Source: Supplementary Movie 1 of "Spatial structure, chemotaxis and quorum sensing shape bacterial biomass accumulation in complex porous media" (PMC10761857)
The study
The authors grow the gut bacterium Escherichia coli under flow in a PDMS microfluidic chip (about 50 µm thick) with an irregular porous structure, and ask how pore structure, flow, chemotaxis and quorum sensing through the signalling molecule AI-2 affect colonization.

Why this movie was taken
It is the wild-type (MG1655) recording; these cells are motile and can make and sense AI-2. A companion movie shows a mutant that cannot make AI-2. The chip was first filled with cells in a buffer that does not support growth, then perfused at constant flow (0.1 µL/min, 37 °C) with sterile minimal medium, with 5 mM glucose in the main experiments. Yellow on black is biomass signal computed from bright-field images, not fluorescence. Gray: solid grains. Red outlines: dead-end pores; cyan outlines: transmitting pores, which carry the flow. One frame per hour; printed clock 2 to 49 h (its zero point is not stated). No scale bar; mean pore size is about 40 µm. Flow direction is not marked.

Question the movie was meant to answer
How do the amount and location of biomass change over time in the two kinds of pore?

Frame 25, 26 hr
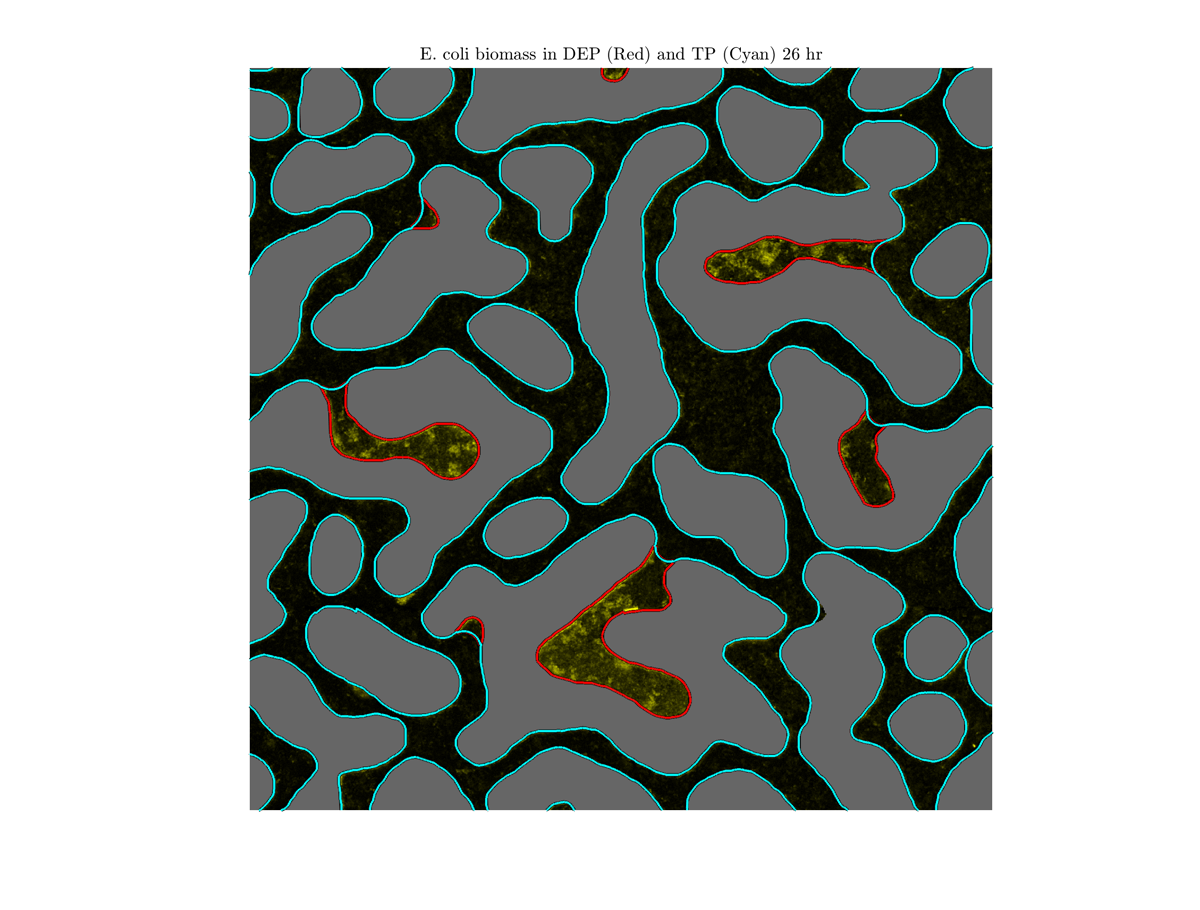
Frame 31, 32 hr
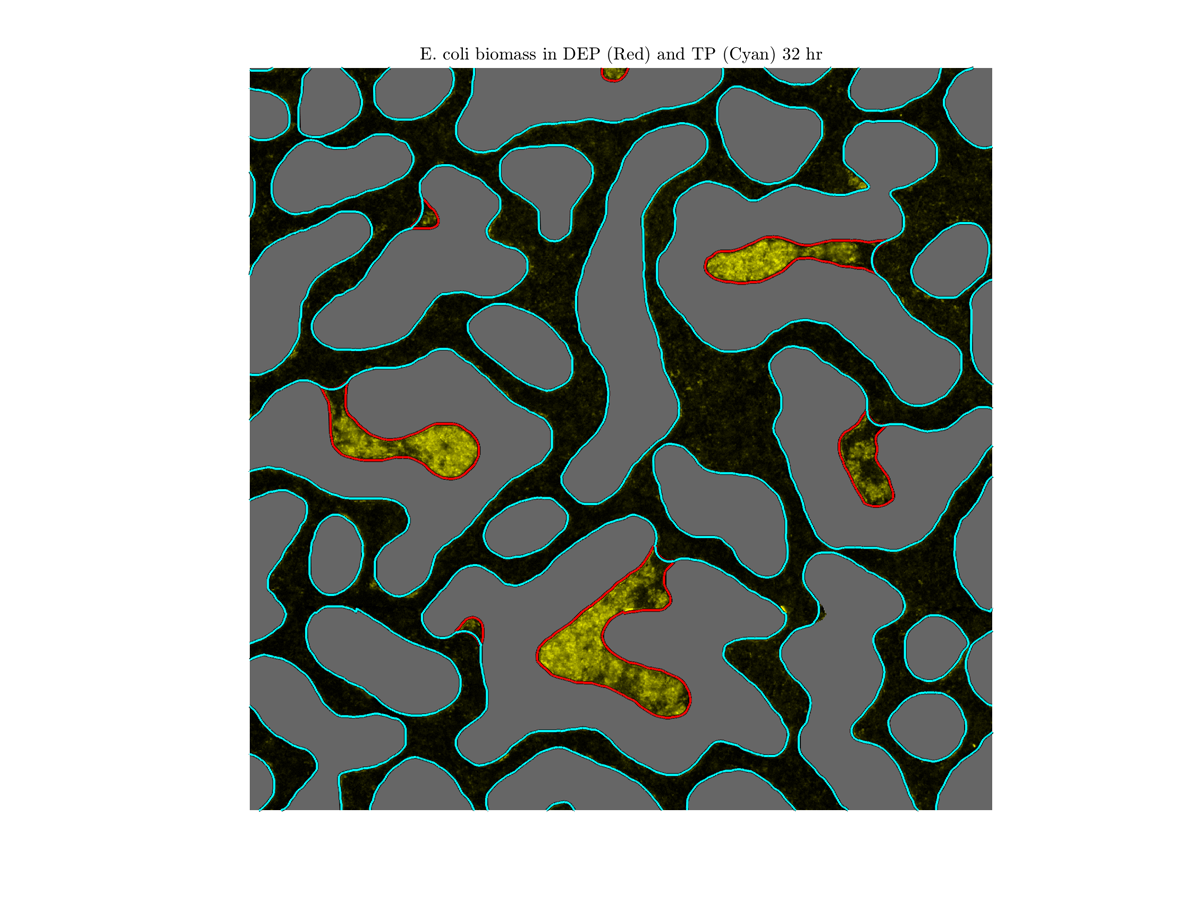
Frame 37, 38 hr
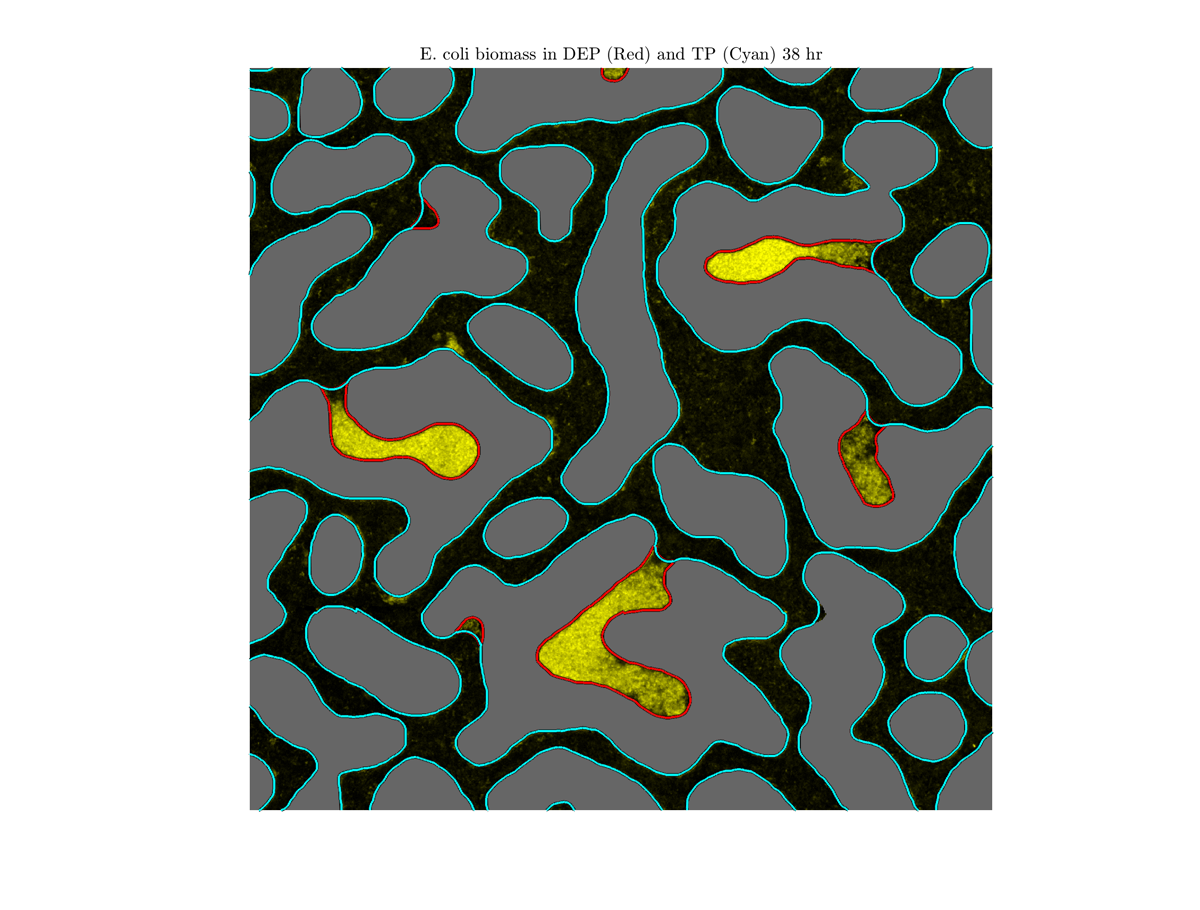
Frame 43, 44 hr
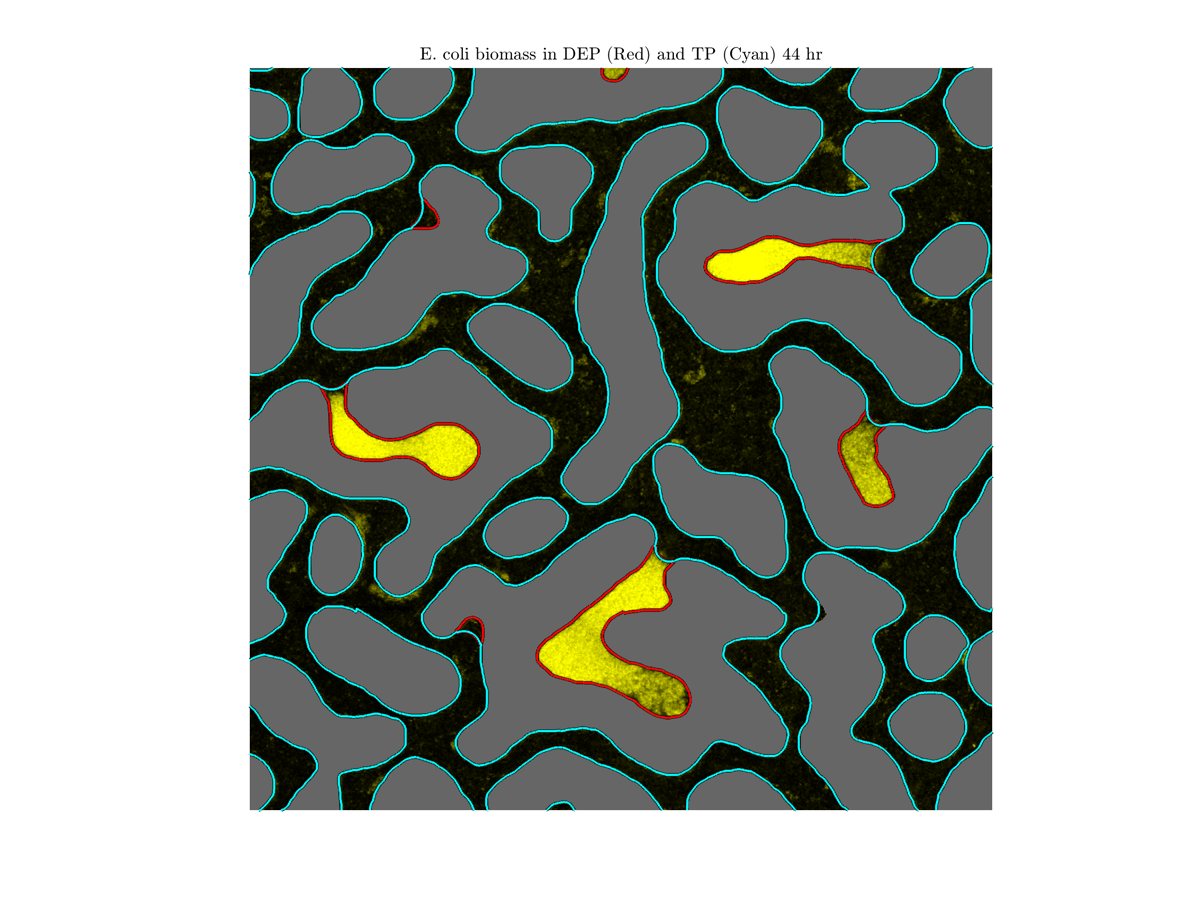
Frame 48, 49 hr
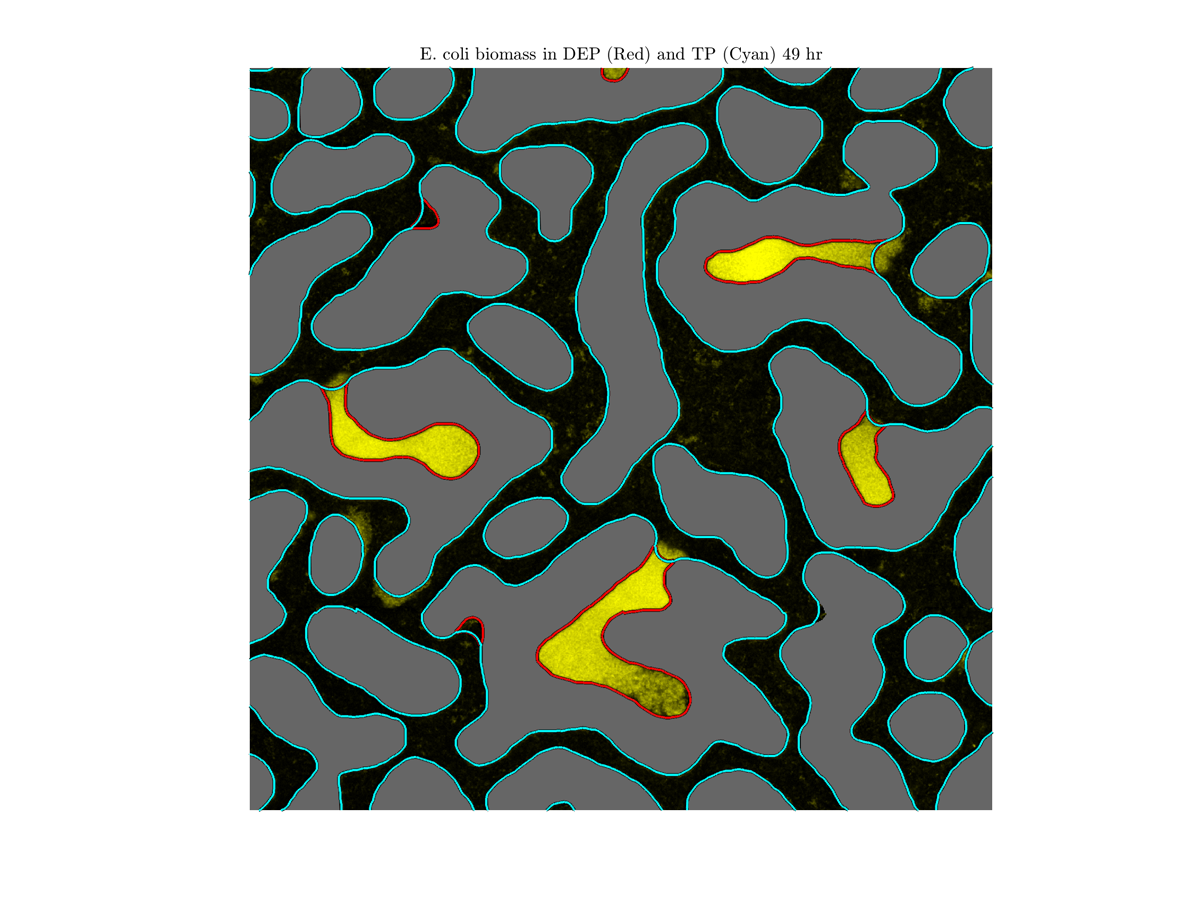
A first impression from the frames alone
The favoured position within a pore reverses, from deep first to mouth-side later. Seen: until about 32 to 36 h the stretches inside the mouths stay patchy or dark while the left pore's blind end and the V-shaped pore's bend are dense. By about 42 to 44 h the left pore's stem is at least as dense as its rounded end and the V-shaped pore's mouth arm becomes very bright. Inference: colonization may pass from a washout-limited stage, where depth retains cells, to a supply-limited stage, where proximity to glucose wins and cohesion resists washout. An end-point image would miss this switch.

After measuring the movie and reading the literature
Deep ends of dead-end pores freeze first
In one recording of E. coli in dead-end pores, the denser end moved from deep to mouth side clearly in one of four pores and slightly in a second, and in three pores the biomass at the blind end became still first while parts nearer the mouth kept changing.

What could not be tested comes first: no movie changes glucose, oxygen or flow, no second long wild-type movie exists, and single cells are not tracked. The cause is therefore inferred.

In one wild-type field with four large dead-end pores, the first reader's reversal is clear in one, slight in one and absent in two. In the V pore the mouth-side part rises from 0.65 of the deep signal at frame 28 to 1.67 at frame 46; its deep arm is never clipped. In the left pore the ratio goes from 0.68 to 1.04 under heavy clipping; the nearly unclipped last frame keeps the sign. The top-right and right pores stay denser deep inside.

A second pattern is stillness. Biomass texture stops changing at the blind end first, and the still zone spreads outward, in two of four pores: V from frame 33 to 44, left from 36 to 47. This order survives three filters and two cutoffs. The top-right pore meets the criterion only at its blind end, where clipping is heavy, and the short right pore never does. Some measures also show the outer mouth region steady late.

The mutant gives a useful contrast. Its three measurable pores go still between frames 20 and 29, the mouth side at the same time or earlier. So stillness alone means little, but its outward order is seen only in wild type. Density is less clean: one mutant pore also crosses weakly toward the mouth, so small crossings can arise without AI-2.

The best reading is that growth stops where supply by diffusion is poorest and goes on nearer the mouth. The paper's reporter, model and oxygen map agree. One result speaks against glucose alone: with ten times more glucose, pore biomass levels off near 40 h at a similar height. Oxygen, acid or crowding may matter. Early washout is not shown; the paper explains early filling by attraction to AI-2, measured between pore classes rather than along depth.

The paper reports depletion from the bottom outward, and its snapshots contain the shift unremarked. It argues that deep cells grow and push others out. The still, non-gaining V deep arm argues against the deepest cells as the source in that pore; the reporter came from another chip, and pushing from the middle remains possible.

Yeast in dead-end chambers already show still, non-dividing cells near the closed end. This is a new case of a known kind, resting on one field.

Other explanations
1. Deep cells grow faster under AI-2 control and push biomass out (source paper). For: biomass spills from mouths; weak mouthward shifts in the top-right pore's near part (3-4 px/h, peak correlation 0.2-0.4). Against for the V deepest fifth: zero shift at correlation 0.96-0.99 from frame 34, and no net gain after about frame 39. Pushing from the middle is not excluded. 15% as the source of late gain from the deepest part.
2. Clipping or optical nonlinearity: excluded for the V deep arm; could account for part of the left-pore effect (30%) and makes top-right texture unreliable. Signal was not calibrated to cell number.
3. Chance placement of clumps: one field, one clear pore; 20% for the density reversal. A mutant pore also crosses weakly, which favours this for small crossings.
4. Attachment without starvation: mutant pores go still too, so stillness alone is not specific; their order is not blind-end first.
5. Static background showing through: unlikely, 5%; V deep texture still changed at frame 28 (0.42) and s.d. is 18.
6. Geometry (narrow or late-filled arm) setting the final density: 15%; not tested.

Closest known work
PMC6624017 (opened, passages): nearest. Yeast in 800 um dead-end chambers: cells near the closed end did not move, grow or divide; those near the opening divided and pushed out. Same kind of result. Left as new here: E. coli in irregular pores beside flow, the timing and outward order of stilling in 2 of 4 pores, and a density reversal clear in 1 of 4.
PMC10761857 (source, opened): outward-moving depletion and reporter front; no density reversal or stillness.
PMC13059767 (opened, passages): bacteria in flow deplete nutrients and form growth gradients along channels; not dead-end pores.
Seen only as search results, not opened: PMC6597062, PMC9093743, PMC11036798.

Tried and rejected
Reversal as a general rule: rejected (clear 1, slight 1, absent 2 of 4). Freezing as general: rejected (graded 2, end only 1, none 1 of 4). My earlier statement that mutant pores freeze all together was not measured by depth; now measured: frames 20-29, mouth side at the same time or earlier. My earlier statement that the mutant shows no shift was too strong: 1 of 3 pores crosses weakly, 1 goes mouth-rich to deep-rich (1.44 to 0.79), 1 stays mouth-rich (1.1-1.4). The fourth mutant pore had no usable mouth. Clipping as the cause: rejected for the V pore only. Block matching: mostly weak peaks, not used as proof of flow. A check returned no output and was rerun as 41. Movie 3 frames 15 and 17 gave identical values, so late frames there may be repeated and are not used. Scale in micrometres: not set.

